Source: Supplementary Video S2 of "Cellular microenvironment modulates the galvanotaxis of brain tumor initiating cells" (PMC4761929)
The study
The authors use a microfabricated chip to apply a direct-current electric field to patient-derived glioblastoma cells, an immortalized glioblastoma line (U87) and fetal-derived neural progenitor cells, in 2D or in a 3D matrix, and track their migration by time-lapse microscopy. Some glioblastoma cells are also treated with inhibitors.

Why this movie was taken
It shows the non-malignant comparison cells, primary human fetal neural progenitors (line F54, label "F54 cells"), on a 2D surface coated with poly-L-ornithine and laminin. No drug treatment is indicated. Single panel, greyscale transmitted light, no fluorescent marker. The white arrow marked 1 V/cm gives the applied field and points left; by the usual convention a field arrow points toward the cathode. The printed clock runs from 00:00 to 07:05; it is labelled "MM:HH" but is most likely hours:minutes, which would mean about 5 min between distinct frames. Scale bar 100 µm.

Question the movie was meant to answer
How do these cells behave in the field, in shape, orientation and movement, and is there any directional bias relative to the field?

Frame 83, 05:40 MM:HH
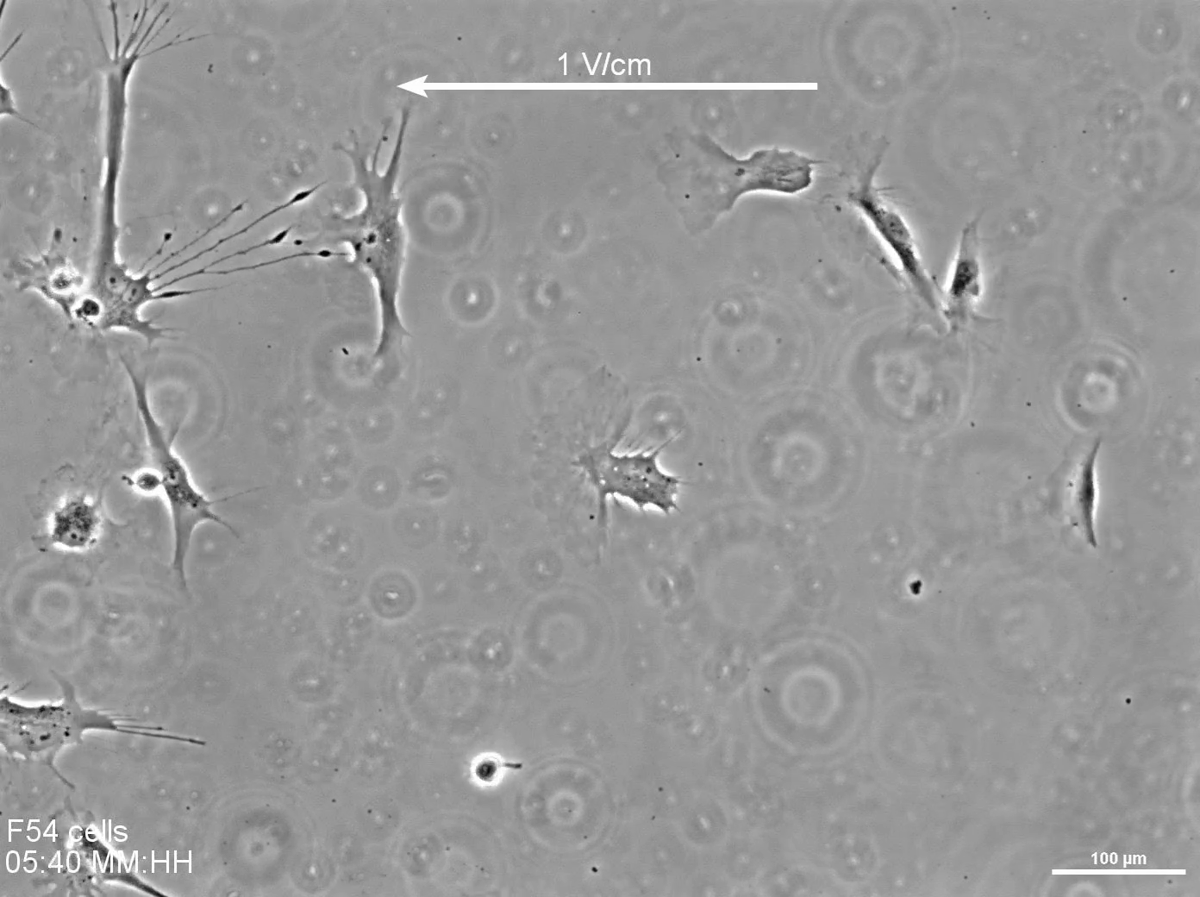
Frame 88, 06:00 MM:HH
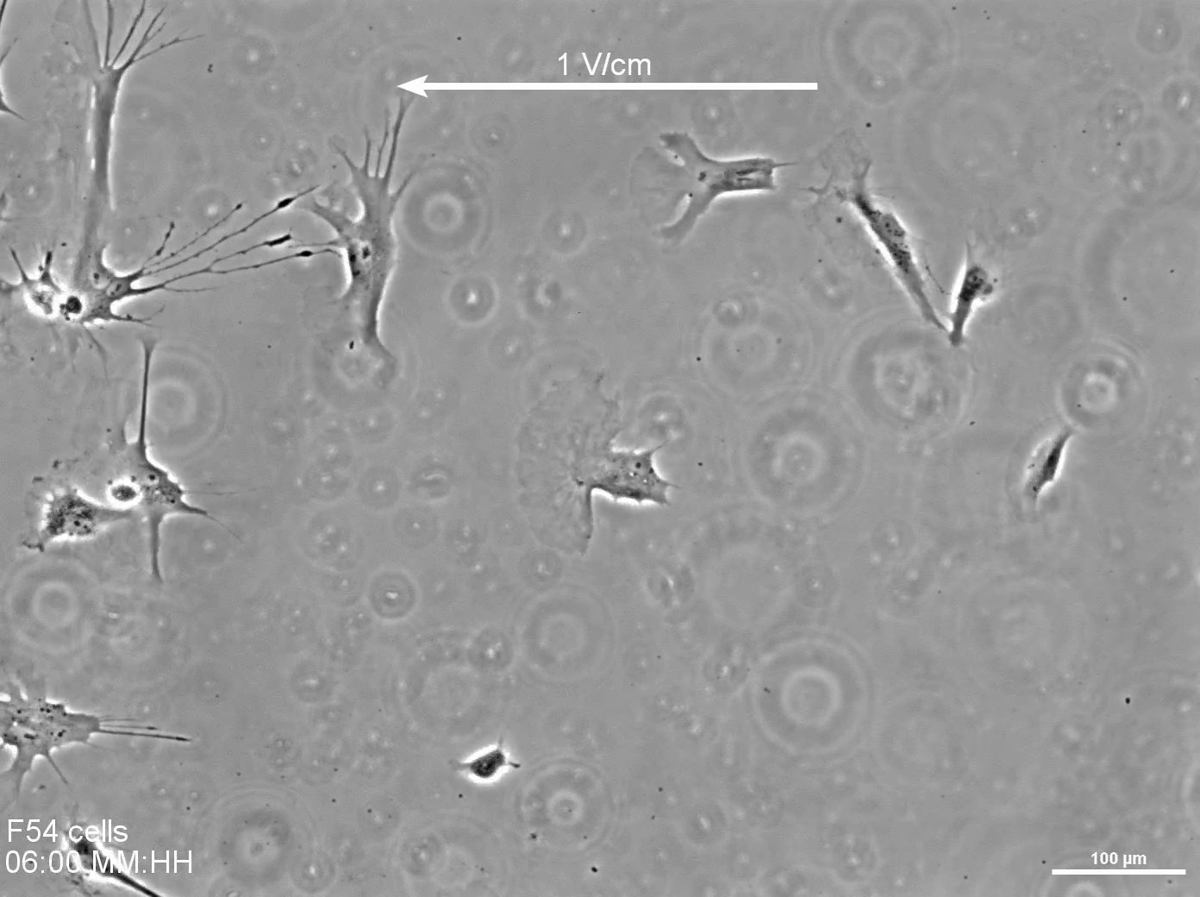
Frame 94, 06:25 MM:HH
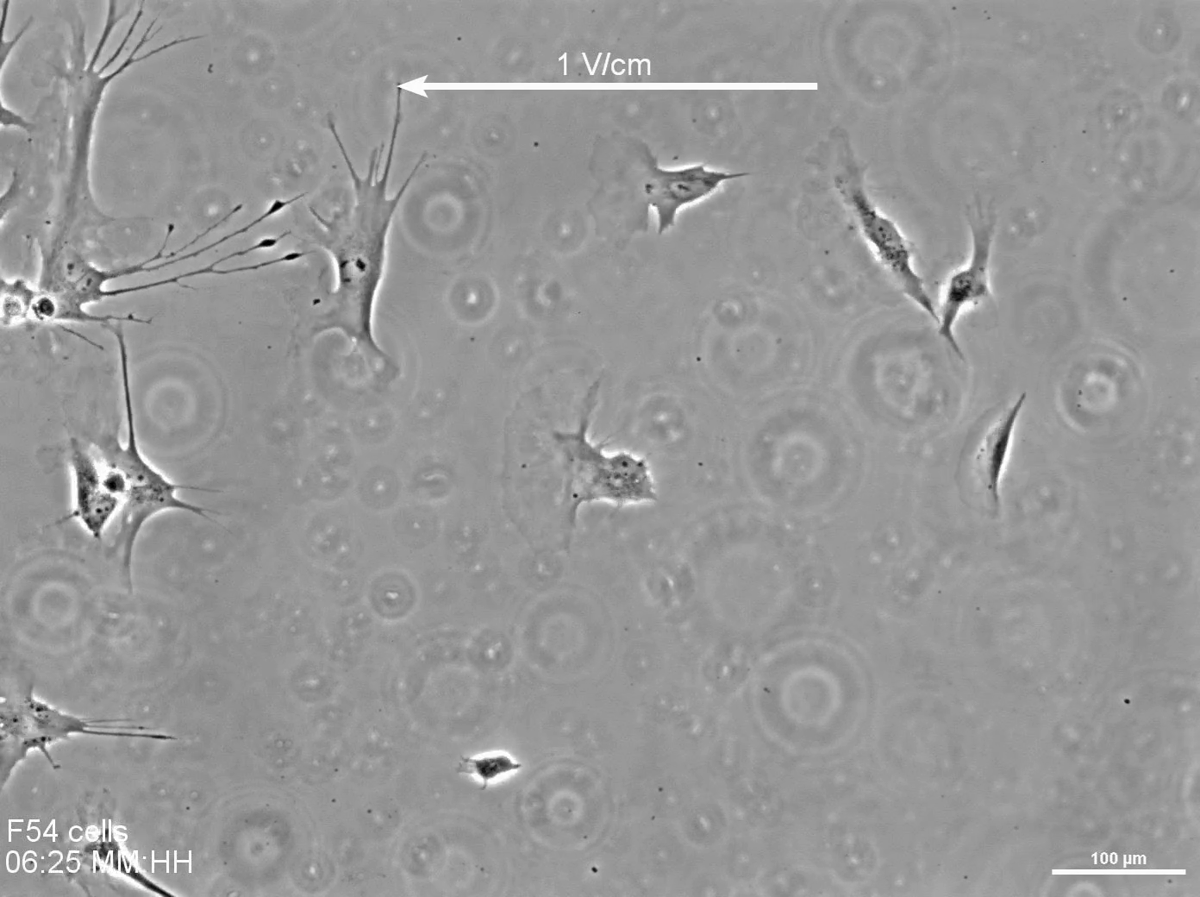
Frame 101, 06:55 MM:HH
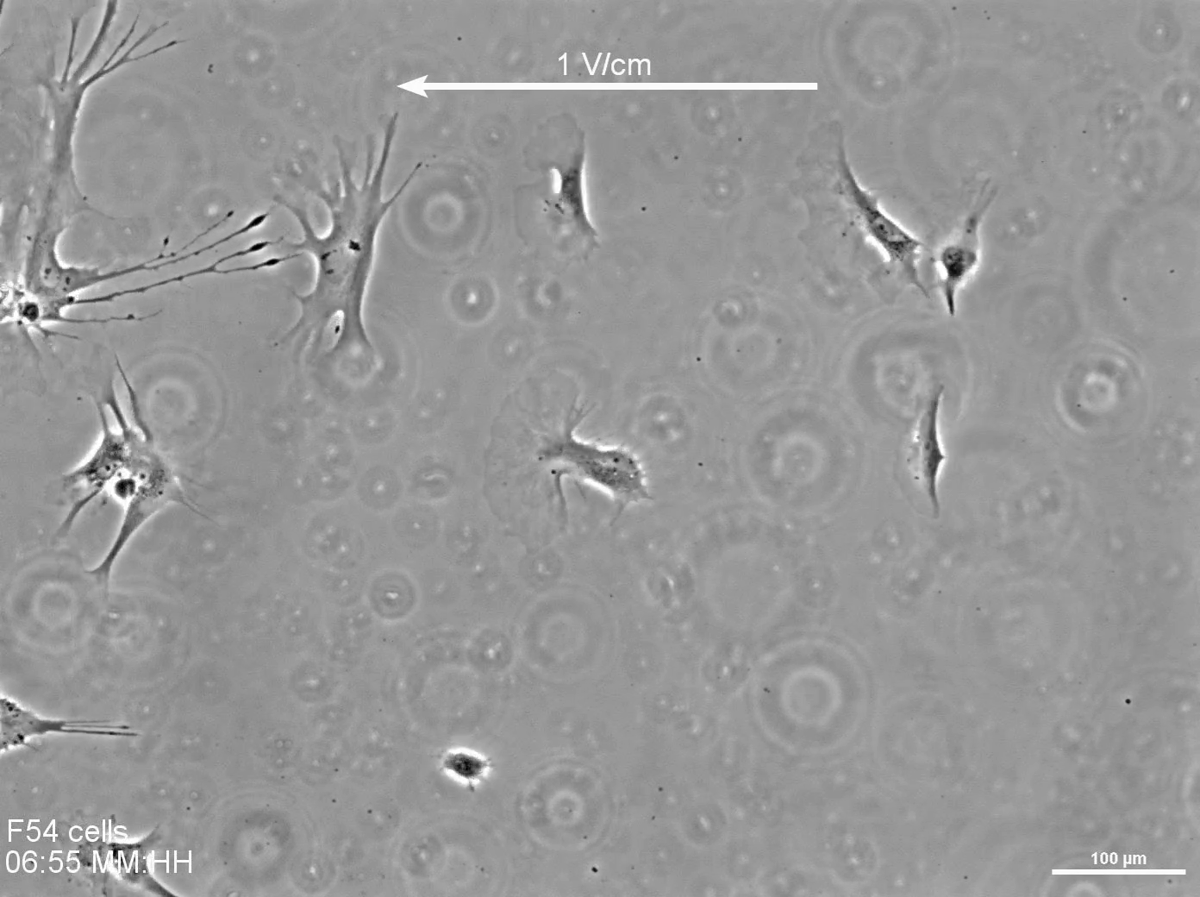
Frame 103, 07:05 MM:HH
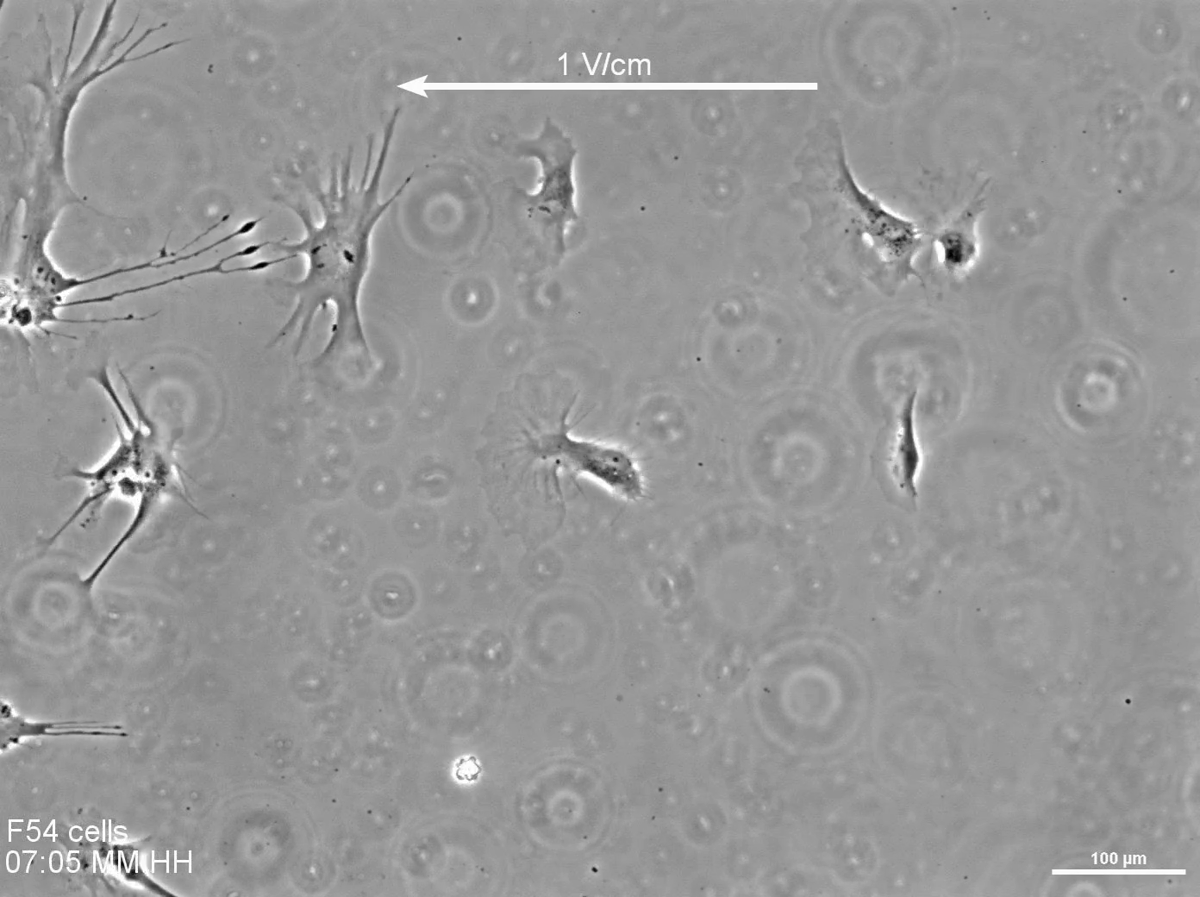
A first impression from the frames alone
The carried body turns from phase-bright to phase-dark when the exceptional anodal cell reaches it: possible corpse engulfment, or a scavenger-like cell drawn to it. Seen: the central cell carries a phase-bright body for about 6 h. The edge cell, the main cell crawling anodally, sends a process to the central cell at the side where the body sits (around frame 88). By frames 91-94 the body is phase-dark inside a bright ring between the two cells, and it stays dark. Known: neural progenitors and microglia can clear apoptotic bodies, and fetal brain cultures can contain other cell types. Inference: the body was engulfed or flattened between the cells. The edge cell, which looks denser and more granular and has a ruffled margin, may be a different cell type or may follow a local corpse signal that outweighs the field. This offers an alternative to random failure of galvanotaxis for the main exception. It is one case, and a change in focal height could produce the same contrast switch.

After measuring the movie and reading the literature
Carried body darkens, starting before the cells touch
In one brain progenitor cell, a small bright body it carries starts to turn dark about 45-75 minutes before a second cell reaches it and stays with its carrier afterwards, so the movie does not show that the second cell came for it or swallowed it.

What could not be tested comes first: there is no z-stack, membrane marker or death marker, so uptake, height and confinement of the body are all unproven. Everything below concerns one body, one carrier and one encounter.

Fetal neural progenitors in this movie mostly crawl toward the cathode, on the left. One carries a small phase-bright body. A second cell enters at the left edge and moves anodally. The first reader suggested that it came for the body, which was then engulfed because it turned dark.

The darkening is real and lasting: median grey fell from 187 (frames 1-72) to 91 (frames 91-104). But it began at frames 72-74, with grey 148 by frames 74-82, darker than any of 21 earlier frames under the re-centred measure. At frames 73 and 76 a clear gap separated the body from the edge cell's veil, and the edge-cell nucleus was 90-108 µm away. Thin veils may meet from frame 79. The process reaches the body around frames 87-89, and the largest single step, at frames 90-91, does coincide with contact of the cell bodies. Contact may therefore contribute to the end of the change, but not to its start.

Movement does not support attraction. The edge cell moved 53 µm anodally in frames 42-72, but in the last 65 min gained 0.2 µm toward the body, while the carrier brought the body 65 µm. It did extend a process toward it. At frames 95-99 it withdrew and the body stayed with the carrier.

A lone rounded cell about 300 µm away switched from bright to dark without any partner and later back. This shows that such a switch does not need uptake; its similar starting time also leaves room for a shared disturbance. A bright body on another cell met a neighbour and did not stay dark. In S1, 2 of 2 followed bodies never turned fully dark.

I favour a change of shape and probably height, then pressing between two cells (about 45%). Slow uptake by the carrier and a change within the body are each about 25%. The height idea is weakened because the body was bright early on while lying away from the soma. I label this artefact because the claimed link between arrival and engulfment rests on sparse sampling and ambiguous phase contrast.

The source paper does not describe it in the passages and figures viewed. Engulfment by neural cells in culture is known.

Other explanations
1. Slow uptake by the carrying cell, completed around frame 91: about 25%. For: lasting darkness, body stays with this cell. Against: halo persists; no marker.

2. Change within the body (death, lysis, or a small rounded live cell flattening): about 25%. For: change starts without contact; the lone cell does something similar; the body is lobed at frames 100-104. Against: last step coincides with contact.

3. Uptake by the edge cell: about 3%. For: its process runs along the body at frames 87-90. Against: it withdraws without it at 95-99.

4. Attraction of the edge cell by the body: under 5%, judged separately from 1-3. For: it travelled 54 µm along the line to the body in frames 42-72 and sent a process toward it at frames 84-88. Against: net gain 0.2 µm in the last 65 min; the line to the body is nearly the anodal direction; a cell entering at the left edge must move right and the carrier moved left.

5. Edge cell of another type: cannot tell. For: granular, ruffled, carries dark bodies. Macrophages go to the anode (PMC6456179); astrocytes differentiated from precursors lose directed migration (PMC3166127). Against: one cell, no marker.

6. Global refocus: not supported by the rings; local focus is not excluded.

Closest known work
PMC3312890 (opened, passages), the nearest: mouse neural stem cell-derived cultures in which astrocytes gather corpses and engulf whole dead cells in time-lapse. Same: a neural-lineage cell holding a body in culture. Differs: uptake shown by confocal and electron microscopy; no field. Left as new here: only a single unlabelled body changing contrast in a field, which is not a finding about uptake.

PMC10820749 (opened, passages): zebrafish Müller glia pass dying cells to microglia. Same: two cells at one body. Differs: no hand-over here.

PMC6456179 (opened, passages): mouse macrophages go to the anode, unchanged by carrying microspheres. Differs: no progenitors or corpses.

PMC3166127 (opened, passages): adult mouse neural precursors go to the cathode; differentiated cells, mostly astrocytes, show no directed migration. A possible reason for an exceptional cell; differs: no carried bodies in the passages read.

PMC6695441 (opened, a check, returned references only; abstract seen): 21 normal cell lines phagocytose other cells.

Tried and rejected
- Global refocus: not supported; main ring stable, weaker ring dips at frames 84-86.
- Measurement depends on hand-placed centre: re-run with 81 shifts, the sequence of steps holds, and the early minimum at frame 52 rises from 133 to 155.
- Lone rounded cell first measured at the wrong place; corrected.
- Distance from the soma as the cause of contrast: contradicted by frames 1-15.
- Contact as sufficient cause: the far-left bright body did not stay dark after contact, but it fluctuates (103-183) and was darkest at frame 28, before that contact.
- Star cell with its dark body: dark from frame 1, so uninformative about the switch.

